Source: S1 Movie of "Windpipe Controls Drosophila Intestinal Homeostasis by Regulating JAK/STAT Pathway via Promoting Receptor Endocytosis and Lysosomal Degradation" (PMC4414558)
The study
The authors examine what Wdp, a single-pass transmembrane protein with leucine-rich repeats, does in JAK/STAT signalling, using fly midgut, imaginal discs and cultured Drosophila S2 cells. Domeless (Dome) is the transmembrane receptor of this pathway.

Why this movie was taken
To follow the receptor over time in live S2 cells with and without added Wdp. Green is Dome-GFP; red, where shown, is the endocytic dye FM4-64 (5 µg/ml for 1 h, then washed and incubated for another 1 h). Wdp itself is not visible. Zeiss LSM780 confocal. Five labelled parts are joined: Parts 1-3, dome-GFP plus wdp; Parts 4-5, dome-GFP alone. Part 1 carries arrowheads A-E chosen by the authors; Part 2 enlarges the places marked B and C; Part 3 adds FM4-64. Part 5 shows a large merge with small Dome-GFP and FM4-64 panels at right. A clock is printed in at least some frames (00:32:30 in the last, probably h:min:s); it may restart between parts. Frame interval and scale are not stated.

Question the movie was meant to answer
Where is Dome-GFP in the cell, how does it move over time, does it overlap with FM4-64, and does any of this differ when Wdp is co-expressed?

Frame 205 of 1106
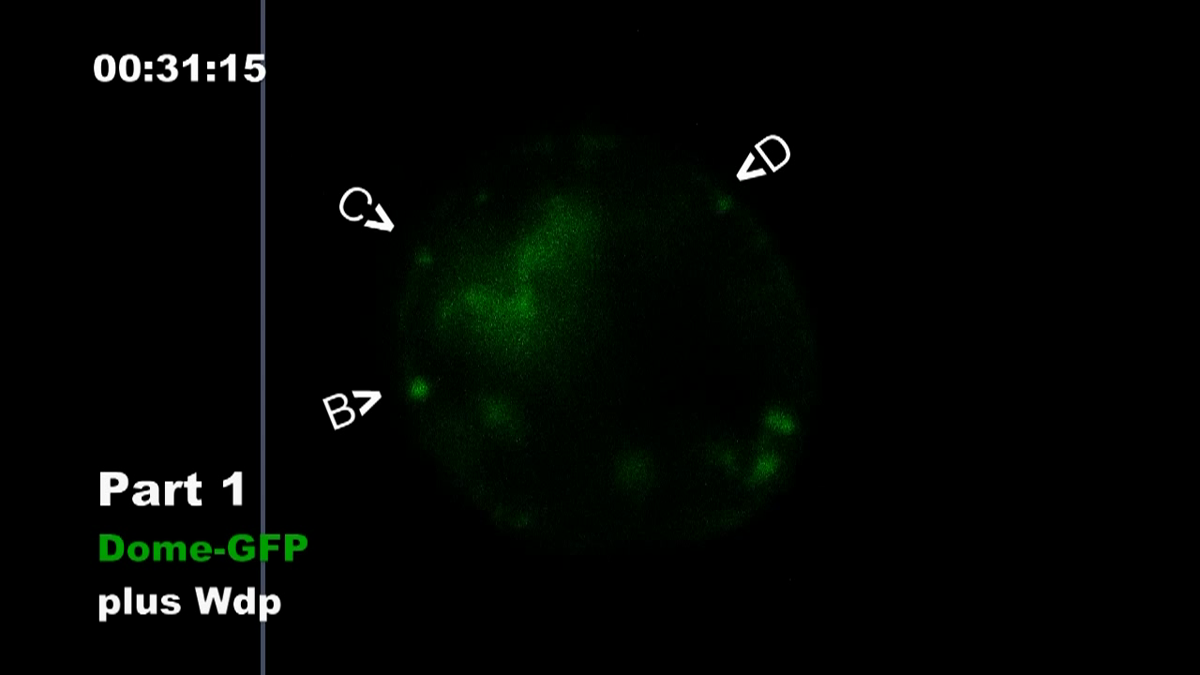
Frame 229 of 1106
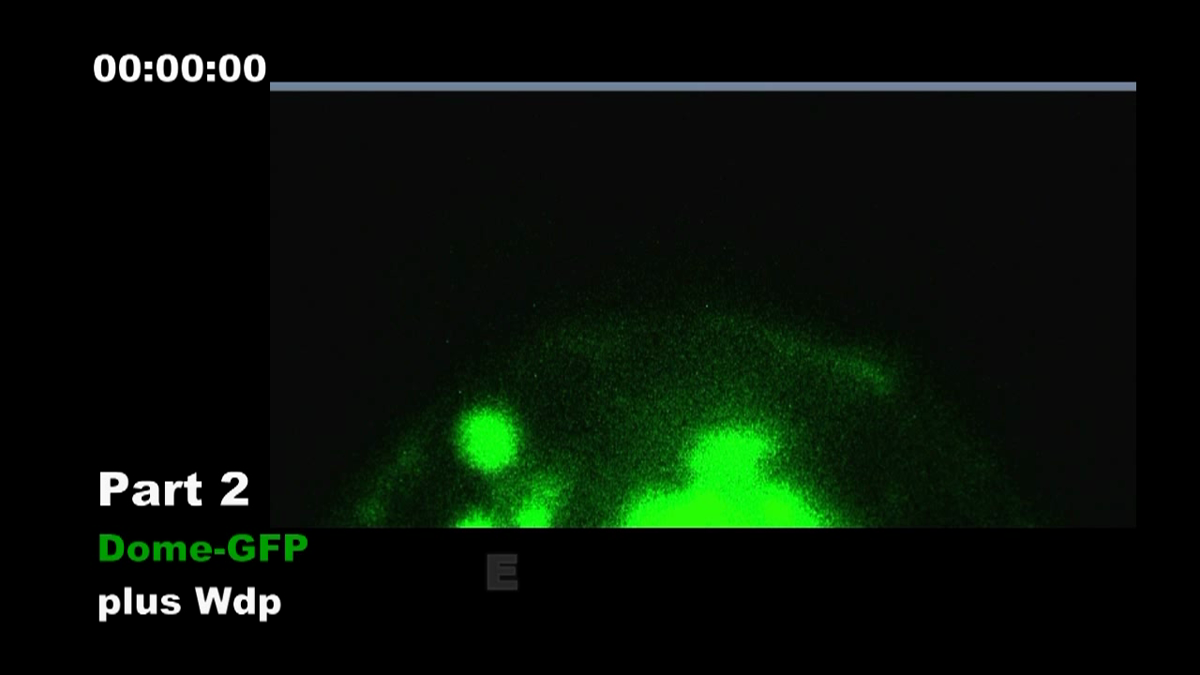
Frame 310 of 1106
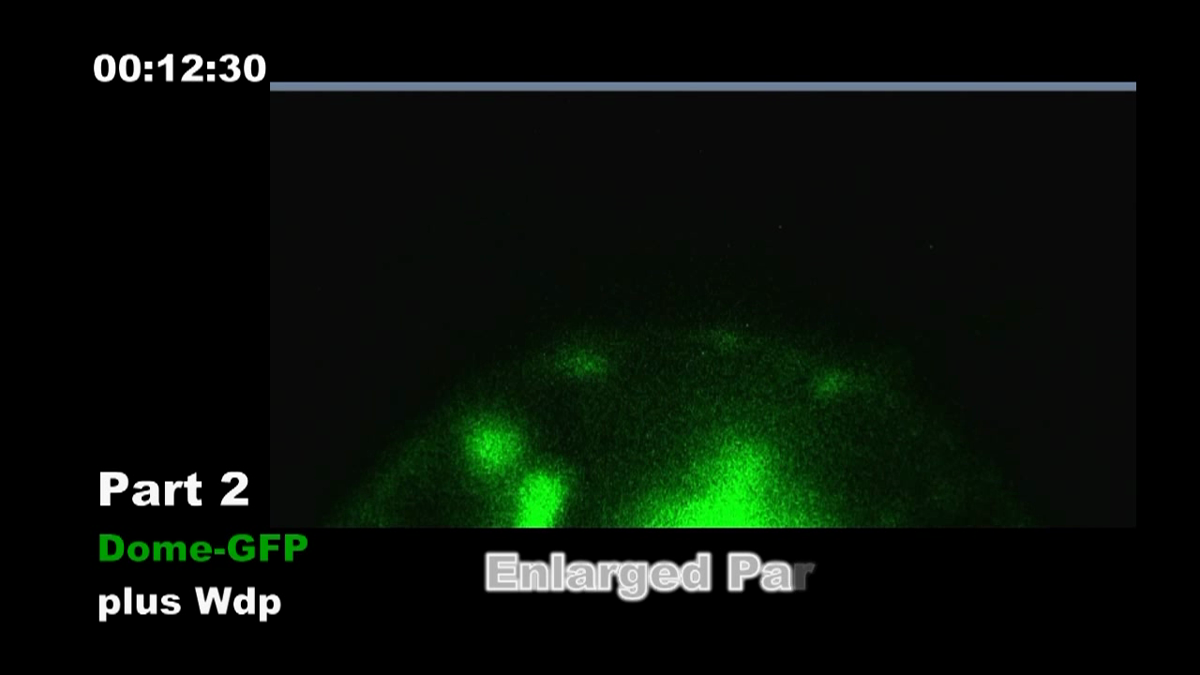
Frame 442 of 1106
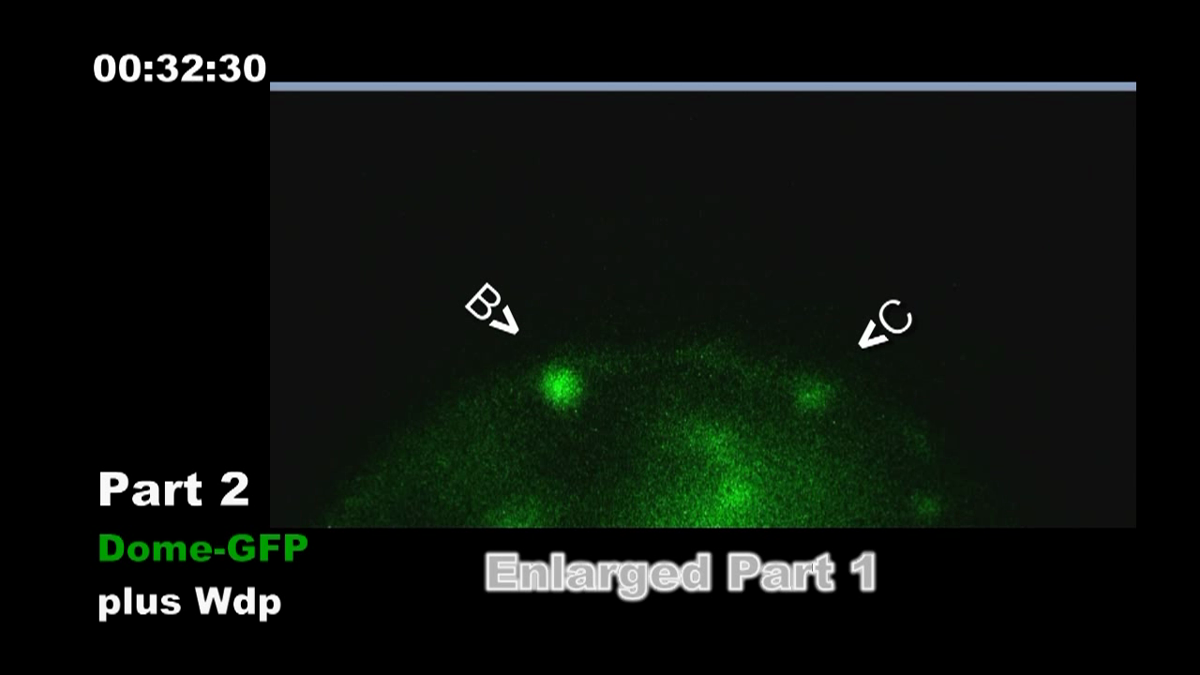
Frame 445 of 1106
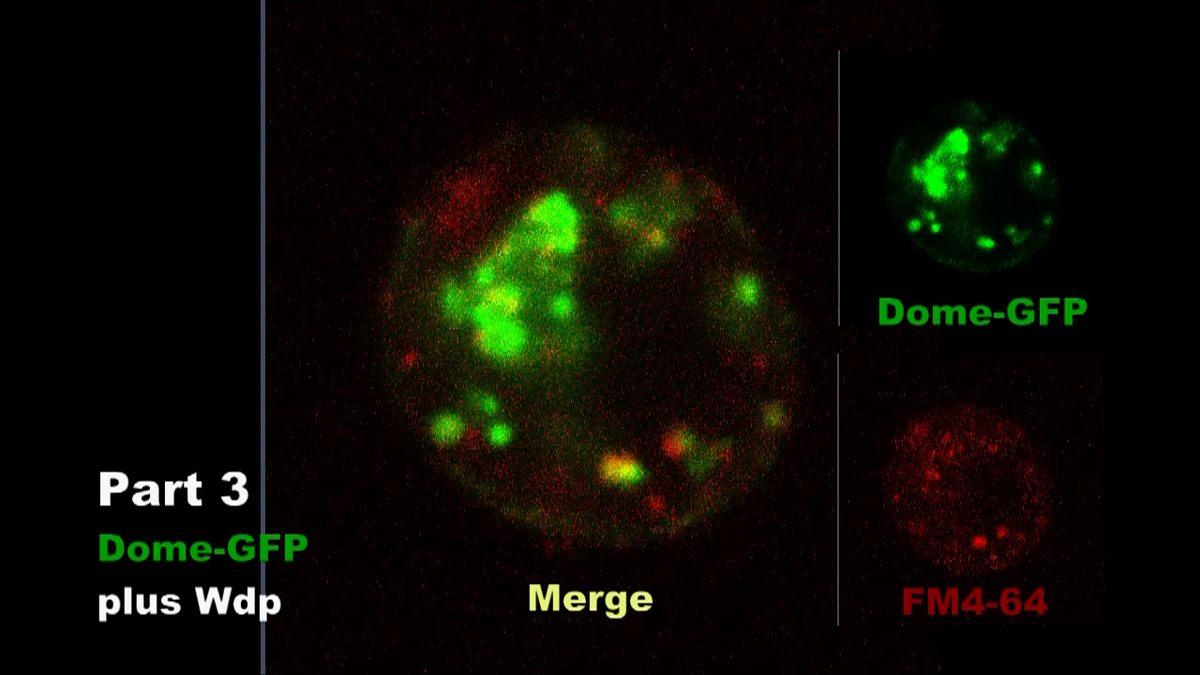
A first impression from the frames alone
Surface Dome condenses into fixed cortical bodies, and B grows for about 20 min without moving inward. A thin receptor-rich membrane stretch shortens into spot C, and a diffuse patch rounds up into B. B keeps brightening to 32:30 at an unchanged depth while the deep receptor dims, so bleaching cannot explain the gain. Faster endocytosis would be expected to send receptor inward, but this looks like capture at a fixed cortical station. Wdp might act by clustering or holding Dome there, with transport inward a separate and slower step. Rising focus or the end-on view of a membrane fold remains possible.

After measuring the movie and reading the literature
Receptor spots brighten at a fly cell's edge
In the one filmed fly cell with added Windpipe, two faint patches of a signalling receptor at the cell edge become compact spots that brighten and do not visibly travel inward, but the focus drifts during the film, only one of the two keeps brightening to the end, and the authors already report receptor clustering there.

What cannot be tested comes first. There is one Wdp cell and one Dome-only cell, with no z-stack, no live clathrin or Rab5 marker and no photobleaching test. Growth, capture and a Wdp cause therefore stay unproven.

What is seen: at the edge of the Wdp cell, 2 of 2 named sites form compact Dome spots. At C a thin bright stretch rounds up over about 9-15 minutes; at B a diffuse patch does the same. B then brightens about tenfold to the end while the whole cell loses some 70% of its green. C does not: it peaks near 25 minutes and declines. B stays about 16-19 pixels beneath the edge; C settles at 10-13 after a small early shift. Display scaling and bleaching do not explain the rise.

Why the meaning is uncertain: the imaging plane appears to move through the cell. Both isolated deep bodies I fitted widen as they fade. FM4-64 was washed out an hour before, yet 6 of 9 rim spots carrying it brighten, and 4 of those then fade. The dye spot between B and C narrows as it brightens and broadens as it fades. Fusion of labelled endosomes could also do part of this. Among 14 green rim spots, 5 rise, 3 rise and fall and 6 only fall, so there is no general growth of cortical bodies.

Focus alone is not comfortable either. B's width hardly changes, its gain exceeds that of clear dye spots (1.5-2.8 fold), and C's streak changes shape. Cell radius gave no sign of drift, though it is a poor gauge near the equator. My reading is real receptor patches or young endosomes whose brightness curves are distorted by focus; twenty minutes of growth is suggested by one spot and not shown.

The Dome-only cell has no lasting compact rim spot from 17 minutes on, and planted spots of B's size were all recovered there, though faint ones were missed. That agrees with the authors, but is one cell against one. Its interior bodies also brighten late, so late brightening is not special to Wdp.

The authors already call B and C newly formed vesicles and state that Dome aggregates on the membrane before entry, perhaps through Wdp. Figs 6 and 7, S7, S8 and S9 add end states, Rab5 dependence and Wdp-Dome binding, but no time course of formation. What remains new is small: a measured curve, and the caveat that B and C are not seen leaving the cortex, so the film shows clustering better than inward trafficking. Clathrin plaques offer a distant precedent. A z-stack series would decide.

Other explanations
1. Focus drift or cell settling alone, 25%. For: broadening deep bodies, dye spots that rise and fall. Against: B's 10x gain at constant width, C's streak, the gap between B and the dye spots.
2. Sustained capture at a fixed cortical station (first reader), 15%. For: B's gain and near-constant depth. Against: 1 of 2 named spots declines, 6 of 14 green rim spots only fall, and no marker identifies the body.
3. Display scaling or bleaching, under 1%.
4. Other (vesicle fusion, membrane fold seen end-on, vertical vesicle movement), about 4%; not separable without z.
Wdp dependence is a separate question. In the Dome-only cell, 0 compact rim spots persisted from 17 min on (7 sampled times; one hit, at depth 29 px, fits the isolated interior body). Planted B-like spots were recovered 24/24 at amplitude 50 and 24/24 at 30 at those times sampled, 10-14/24 at 20 and 0-1/24 at 12. So a B-sized spot would have been seen, a faint one not. Before 17 min the cell moves and the outline fit fails. This agrees with the paper's legend but is 1 cell against 1. Interior bodies there also brighten late: core p99 84->226 with ring about 52; one isolated body 49->117, irregularly, so late brightening itself is not special to Wdp.

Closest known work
Nearest, opened: PMC4414558, the source: same cell, same spots, aggregation before internalisation and Wdp clustering already proposed. Left as new: only the measured time course and the remark that B and C stay at the cortex.
PMC2731173, opened (passages): long-lived clathrin plaques (mean about 271 s) at the adherent surface of mammalian cells, moving inward before fission; a like idea, but other cells, marker and surface, and shorter lives.
PMC10112927, opened (passages): Dome-GFP accumulates at cortex and in intracellular structures in drn mutant embryos; fixed tissue, no Wdp.
PMC10113886, opened (passages): Wdp as a chondroitin sulfate proteoglycan; no Dome clusters in the passages read.
Not opened, abstracts only: PMC5511353 (flat clathrin lattices as receptor hubs), PMC3470869 (cargo ubiquitination and pit scission).

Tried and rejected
My earlier statement that every rim spot followed rises at some time was wrong: the census gives 6 of 14 green and 3 of 9 dye spots that only fall. Also not unanimous on depth: the spots near D (310 deg) and A2 (36 deg) shift inward about 9-12 px in the cell-centred frame, so 'stays at the cortex' is kept only for B and, after rounding, C; that frame uses an interpolated centre and is rough.
Bleach-normalised growth (48-fold for B) discarded: normaliser dominated by defocusing bodies. Arc budget for membrane feeding B uninterpretable: contaminated by deep-body light. Cell radius flat at 208-211 px, so it gives no support for drift, though insensitive near the equator. Core contrast fell only 0.31->0.22-0.27 and did not grade focus. First edge fit spoiled by arrowheads. Dye spot Lred2 lost, not used. Early Dome-only outline fits unstable.

